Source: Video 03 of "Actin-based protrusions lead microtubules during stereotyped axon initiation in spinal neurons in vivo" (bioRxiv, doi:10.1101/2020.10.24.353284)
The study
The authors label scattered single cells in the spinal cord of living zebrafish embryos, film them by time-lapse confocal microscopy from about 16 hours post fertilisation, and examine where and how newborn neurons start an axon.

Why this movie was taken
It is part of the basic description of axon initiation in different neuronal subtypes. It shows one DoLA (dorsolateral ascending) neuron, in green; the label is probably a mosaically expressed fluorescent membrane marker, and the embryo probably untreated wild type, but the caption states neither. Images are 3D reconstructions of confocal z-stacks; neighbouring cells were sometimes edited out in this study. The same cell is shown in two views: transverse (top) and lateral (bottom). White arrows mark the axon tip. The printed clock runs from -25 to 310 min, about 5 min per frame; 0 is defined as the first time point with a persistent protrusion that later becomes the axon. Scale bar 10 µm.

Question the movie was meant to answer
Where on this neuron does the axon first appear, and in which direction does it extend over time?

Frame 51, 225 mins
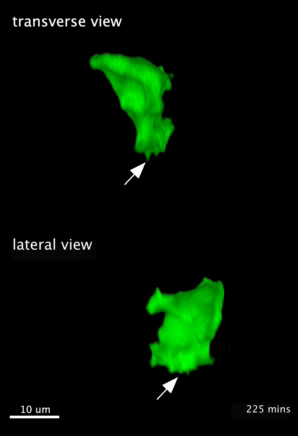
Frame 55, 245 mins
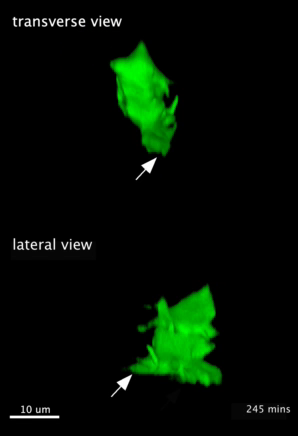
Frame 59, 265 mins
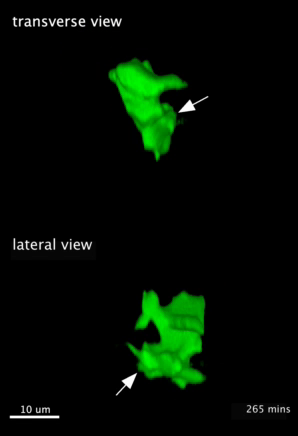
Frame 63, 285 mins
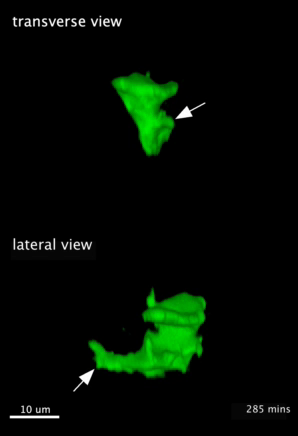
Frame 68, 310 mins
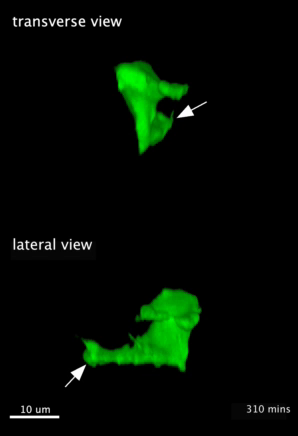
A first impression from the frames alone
A second, longitudinal shelf forms on the soma parallel to the axon at about the time of the turn, leaving a groove between them. Seen: from 250-260 min a side process in transverse view matches a ridge of fairly even thickness running along the head-tail axis in lateral view. It persists to 310 min and ends in a blunt rostral projection parallel to the axon. In transverse view the shelf and the axon bracket a concave notch. Persistence of about 50 min is unusual beside the minute-scale turnover of most soma processes. Inference: the cell may be clasping or following an unlabelled longitudinal structure, such as an axon tract or a row of neighbours, and the same contact could orient the axon. The shelf could also be an early second neurite.

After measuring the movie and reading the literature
Neuron body grows a shelf alongside its axon
In the one cell filmed, as a young spinal neuron's axon turns towards the head, the cell body also pushes out a broad process on its outer side for about an hour, leaving a groove between process and axon; what lies in that groove cannot be seen.

What fills the groove could not be tested: this movie has no tract or surface marker, and only one DoLA cell was available. What follows is one cell's shape.

A DoLA neuron starts its axon ventrally and later turns it towards the head. Around the turn, a second ledge appears on the cell body. In transverse view the outer face of the cell is only shallowly concave for 55 frames (median 1.0 µm, none above 2.9). From 250 min the notch is 2.4-4.9 µm deep, and 10 of 13 frames exceed the earlier maximum. Above it lies a process 4-6 µm long. In lateral view this is a ridge about 3 µm thick along the body axis, lengthening to about 12 µm by 290 min (by eye; the automatic detector caught 5 frames). The axon marker turns rostral at 245 min and clear extension starts at 275-280, so which leads is unknown. The first reader's claim needs narrowing: the continuous ridge lasts about 255-290 min, then splits into a knob and a flap, and smaller notches had come and gone earlier.

It is not a displaced optical slice, since basal and apical edges bulge in opposite directions in 13 of 13 frames, though the lateral edges give a mixed result before 280 min. A broad root argues against a passing fibre. The caudal edge is oddly straight in frames 58-60 and neighbours were sometimes edited away, so a trimmed edge remains possible.

The notch opens towards the cord's edge at the level where the paper draws the dorsal longitudinal fasciculus, which Rohon-Beard axons form by 18 hpf. A soma sheet around that bundle is my leading reading, at about 40%. Against it, other somata in the paper sit 2.0 ± 1.1 µm from the surface, one near 5 µm (n = 5), so depth alone proves no bundle. An ordinary broad lamella is nearly as likely (33%), though this one outlasts the paper's non-axonal protrusions, measured in nocodazole (16 min). Any role in the turn is untested (10%).

None of 5 other movies shows a lasting equivalent; Video 06 has one frame of similar depth. None is stated to be DoLA.

The authors pictured the shelf without comment in Figure 1F, 4h; the published-version passages read do not mention it. Known longer basal protrusions come before the axon. What is left as new is a description, in one cell.

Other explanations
1. Ordinary broad transient soma lamella, nothing particular in the groove: about 33%. For: earlier basal processes in this cell, one similar-depth frame in Video 06, fragmentation after 290 min. Against: 13 consecutive frames (about 60 min) and about 12 µm of base, against 16.2 ± 7.2 min, 4.4 µm long, 1.0 µm wide for the paper's non-axonal protrusions (41 protrusions, 16 cells, under nocodazole, so an imperfect comparator).
2. Lips left as the soma withdraws from the surface or is indented by neighbours: about 14%. For: dorsoventral height falls from about 27 µm at 190 min to 16-18 µm near the end and the apical edge moves basally; soma-surface gaps of several µm occur without this. Against: shelf tips also move outward by several pixels; no fixed reference.
3. Neurite or remnant of another labelled cell, incompletely edited: about 8%. For: neighbours were 'occasionally' edited out; straight caudal edge in frames 58-60; the ridge's rostral end advances. Against: broad root on the soma, 4-6 µm deep.
4. Early second neurite/dendrite: about 4%. For: rostral knob at 295-310. Against: it does not extend before the movie ends.
5. Motion, crop or rendering artefact: about 1-2%.

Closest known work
Nearest: PMC9638849 (published version, opened by keyword). Same: describes this experiment and Movie EV3. Differs: the passages read do not mention a shelf or groove; its figure was not viewed.
PMC6584357 (opened): rostral and caudal basal protrusions of newborn spinal neurons. Same: basal, longitudinal. Differs: before the axon, mean about 87 µm, lasting 6.8 h, usually retracted before the axon; here a short soma-wide sheet about 4 h after initiation.
PMC3121664 (opened): Rohon-Beard central axons pioneer the DLF and fasciculate by contact. Same: tract and stage. Differs: axon-axon contact, no interneuron soma clasping the bundle.
Left as new: only the description, in one DoLA cell, of a broad basal soma process and groove coinciding with the rostral turn. Searches gave no matching title or opening. Bernhardt 1990 could not be opened.

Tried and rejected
Z-slice displacement: rejected (the lateral half of the test is mixed before 280 min). Flat basal crop: rejected. Saturation: rejected for frames 44-68. Hull-based notch measure jumped between sides of the cell and was replaced by lip-to-lip depth. The automatic ridge detector missed ridges visible by eye at 255-265 min. Straight caudal edge as proof of editing: inconclusive. Groove depth as proof of a tract: rejected, because the paper's soma-surface gaps overlap it. Shelf as a relic of pre-axonal basal protrusions: disfavoured, as the large shelf appears about 4 h after initiation.

